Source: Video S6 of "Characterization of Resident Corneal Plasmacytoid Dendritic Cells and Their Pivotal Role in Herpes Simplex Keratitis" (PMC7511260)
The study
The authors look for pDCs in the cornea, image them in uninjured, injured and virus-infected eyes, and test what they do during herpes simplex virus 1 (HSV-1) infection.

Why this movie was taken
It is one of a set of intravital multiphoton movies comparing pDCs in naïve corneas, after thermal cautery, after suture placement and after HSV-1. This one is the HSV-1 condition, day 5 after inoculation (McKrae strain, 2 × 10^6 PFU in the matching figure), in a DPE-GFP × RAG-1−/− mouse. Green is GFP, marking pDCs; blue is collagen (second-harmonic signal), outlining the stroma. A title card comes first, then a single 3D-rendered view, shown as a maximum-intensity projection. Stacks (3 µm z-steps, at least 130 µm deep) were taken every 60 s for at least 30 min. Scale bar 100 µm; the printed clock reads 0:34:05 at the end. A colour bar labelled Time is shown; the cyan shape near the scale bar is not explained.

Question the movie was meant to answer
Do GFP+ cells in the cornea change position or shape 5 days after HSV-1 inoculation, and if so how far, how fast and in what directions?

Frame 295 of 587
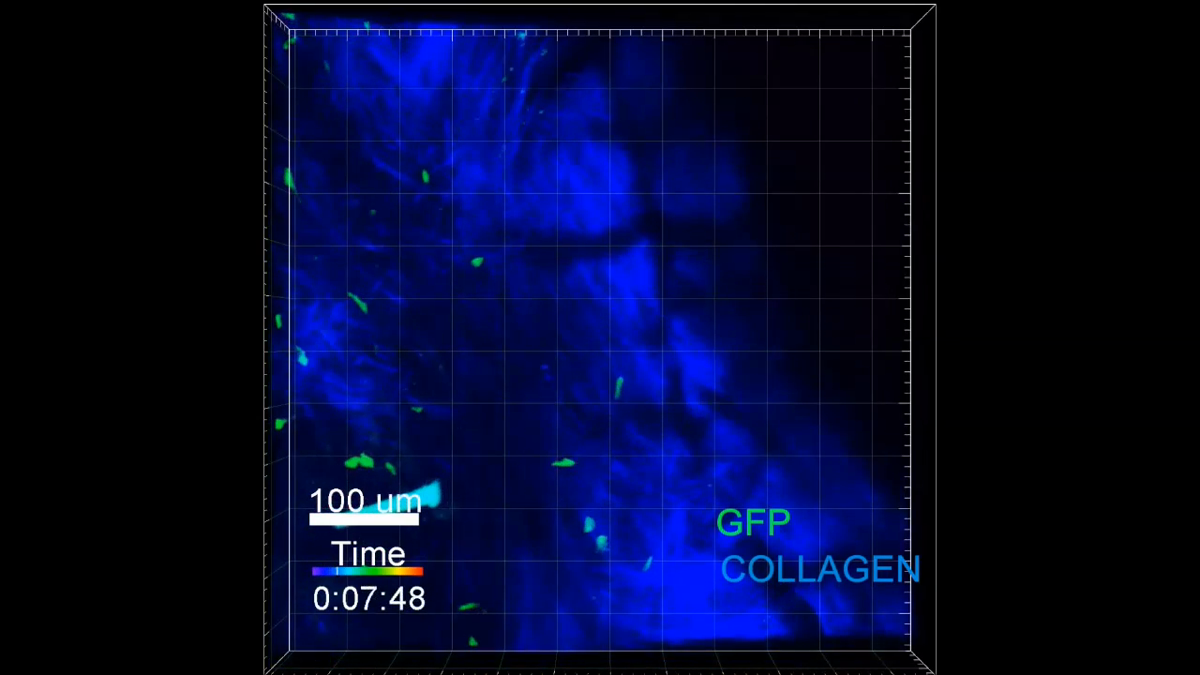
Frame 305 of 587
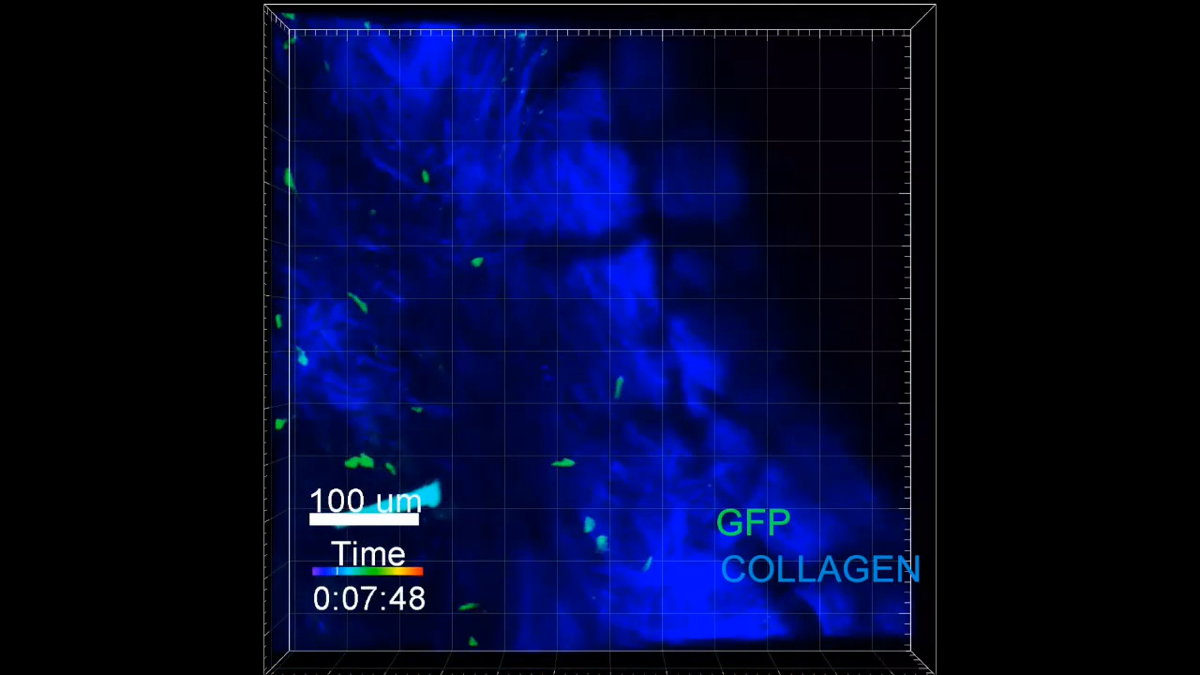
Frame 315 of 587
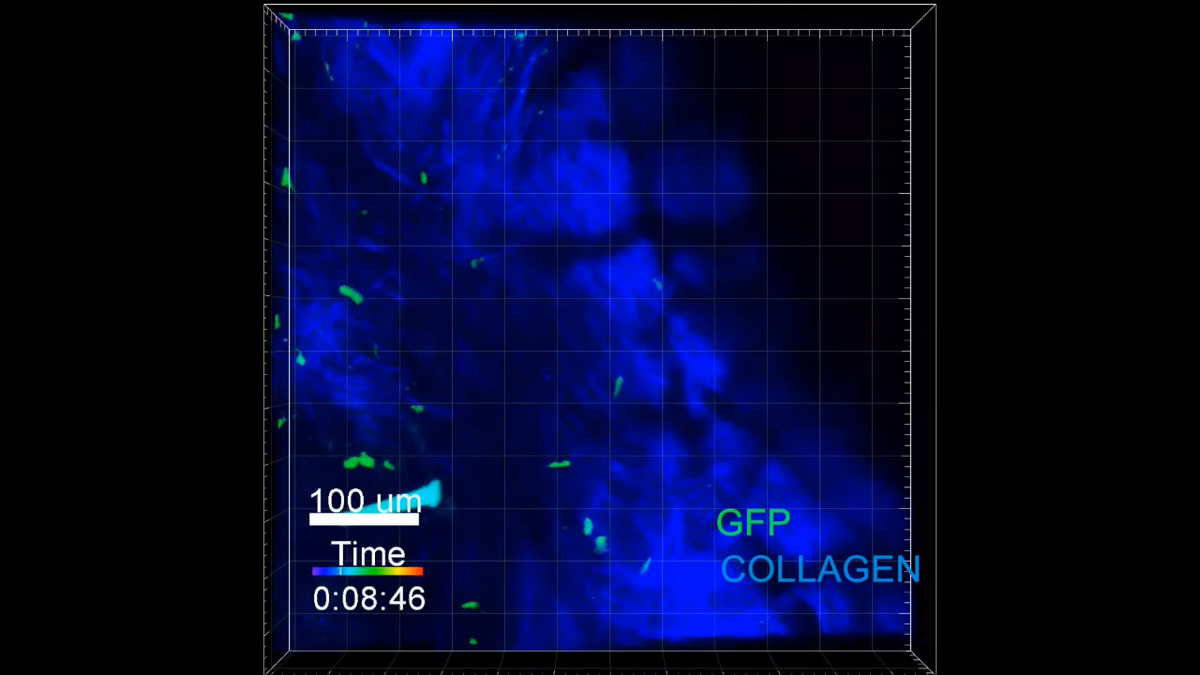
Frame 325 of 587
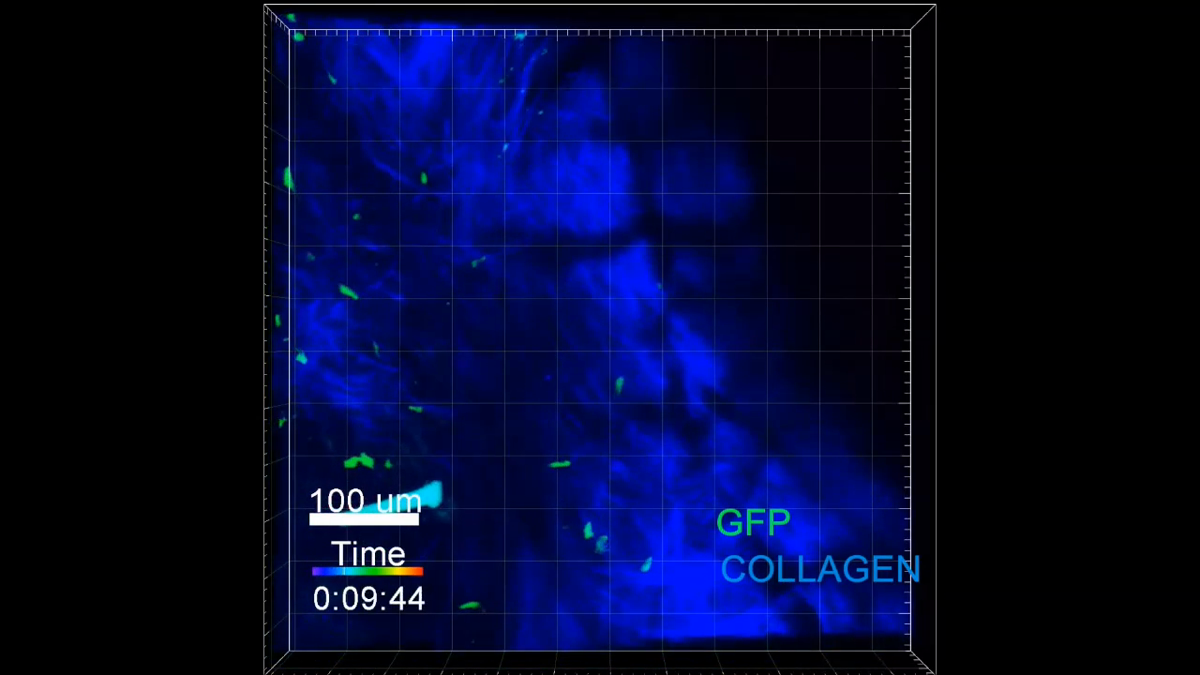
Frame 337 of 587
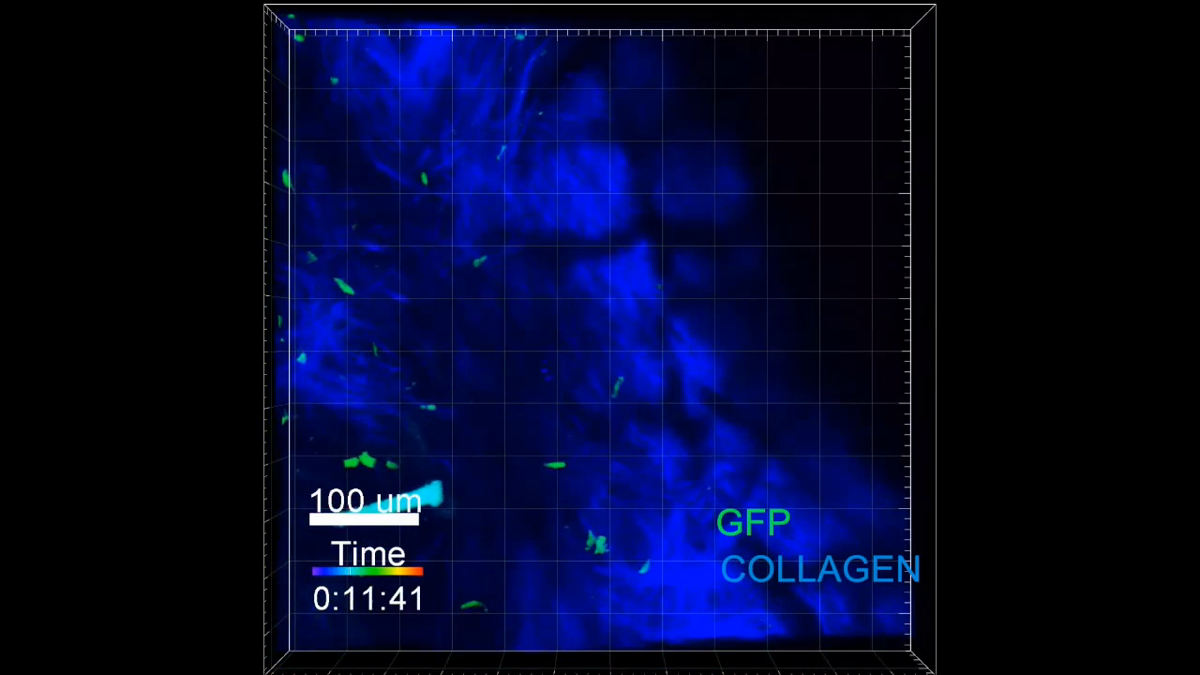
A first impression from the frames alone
One cell visits, leaves and revisits the same stationary partner. Seen: one body approaches its partner at about 4 µm/min, shares an outline with it by 11:41, separates by 13:38, travels about 33 µm away by 20:27, then turns and lies beside the same partner again by 29:13. The partner, the collagen and the large object stay nearly fixed. The two bodies end as separate, compact cells side by side. Inference: repeated visits could be a signalling or sampling contact, attraction to something near the partner, or simply use of one track that passes the partner. The projection cannot show contact.

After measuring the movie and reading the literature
Immune cell passes a neighbour, then backtracks
In a virus-infected mouse cornea, one immune cell crept past a still neighbour, went on until it was about 48 micrometres away, turned and came back along nearly the same line to lie beside it again, which can be explained by back-and-forth movement on one path without any special tie to the neighbour.

What cannot be tested comes first: the movie is a projection, the partner has no identity beyond being GFP+, and infected cells are unlabelled. So contact and signalling cannot be judged, and everything below concerns one cell of one pair.

The event itself is real. In the HSV-1-infected cornea a compact GFP+ cell starts about 29 µm from a stationary GFP+ neighbour, approaches, and shares its projected outline from about 10.7 to 12.7 min. It passes on. At 20.5 min the centres are 48.5 µm apart, with an edge gap of 33.6 µm. It turns, thins to a dim filament, and by 29.2 min lies beside the same neighbour, with a gap of about 3 µm, where it stays until the movie ends at 34 min. Drift cannot produce this, as the positions are relative. Identity is weakest at the filament stage, but the authors joined the same positions into one track.

Does the cell come back for the neighbour? I ran the reader's own test. Seventeen of 36 points along the path were visited twice as well, so two visits do not single the neighbour out. The cell stayed put three times: at the start, at the far turn, and at the end beside the neighbour, each for six or seven stacks. Only one of the three is at the neighbour. The return leg follows the outbound one to within about 3 µm, closer than 96% of random turns. A second cell in the field also slides back and forth with no bright neighbour at its ends, and the paper's suture example loops back too.

Some measurements lean the other way. The last stay beside the neighbour is real. The median speed near it is lower (2.4 against 3.5 µm/min), though within chance (p = 0.41), and only 11% of randomly turned returns would have reached it. My earlier statement that the cell was no slower near the neighbour rested on a jittery reference and is withdrawn. The collagen image does not resolve a channel, so a guiding track is inference. Revisit counts in the other movies failed their positive control and decide nothing.

I therefore favour reversal along one path at about 60%, with attraction to the neighbour at about 22%. The authors already show this cell: it is the HSV-1 example in Figure 2A, with the doubled-back track drawn beside the neighbour, though no passage read mentions revisits. The nearest other work opened describes pDCs arresting at macrophages in infected marrow, which is a different behaviour.

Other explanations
1. Attraction to, or sampling of, B or something near it (about 22%). For: two approaches, touching outlines on the first, a stay at the end, 11% chance of hitting B on a random return. Against: equal or longer stays away from B; no significant slowing; the first pass was not a stop; one pair only.
2. Wandering with a chance reversal and no track (about 13%). For: reversals in all 4 movies; the paper finds no difference in meandering index among inflamed conditions. Against: tight retrace (3.7% by rotation).
3. Two cells joined into one track (about 4%). For: dim filament and 18.5 µm step. Against: gradual changes elsewhere, and the authors' single track.
4. Drift or rendering (about 1%). A moves relative to B and to the elongated cell at lower right, which stay put.
The bodies may lie at different depths under every rival. 'Mixed signal' is not evidence of a special cell: blue in A and B is close to the blue around them and falls as collagen dims.

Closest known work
PMC7511260 (source, opened): nearest; same cell, partner and out-and-back track in Figure 2A. Left as new: only the distances to the partner, the retrace error and the point-by-point visit count.
PMC9648966 (opened): pDCs arrest at CD169+ macrophages in malaria-infected marrow, contact time rising from about 2 to 16 min. Same cell type and contact question; differs in stable arrest, identified partners and many cells; no return visits by one cell in the passages read.
PMC11254756 (opened): patrolling pDCs and megakaryocytes in marrow; different tissue and partner.
PMC7227427 (opened): conventional dendritic cells of the ocular surface in dry eye, meandering index 0.17-0.30, nerve contact rather than cell pairs.
PMC6474329 (not opened, abstract): dendritic cells in confined spaces; a lead only.

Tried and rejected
First population tracker: about 159 detections per stack, mostly grid crossings, and it lost cell A; its revisit counts (HSV-1 1 pair against null 0.07, p = 0.065; naive 0, cautery 1, suture 0 against 0.13, 1.22, 0.95) are not used either way, although the HSV-1 value leans towards the partner reading. Second tracker, grid suppressed: recovers A only from stack 14, so its counts are rough.
My first claim that A is not slower near B (5.1 against 4.6 µm/min) was inflated by jitter in B's centroid as B broke up; a check replaces it.
Shared dimming of B and the elongated cell is weakly correlated (0.24), so B's brightness and lobes are left uninterpreted. Depth from the two renderings was not attempted: resolution too low. Searches found no direct match for return visits or retracing by corneal dendritic cells.

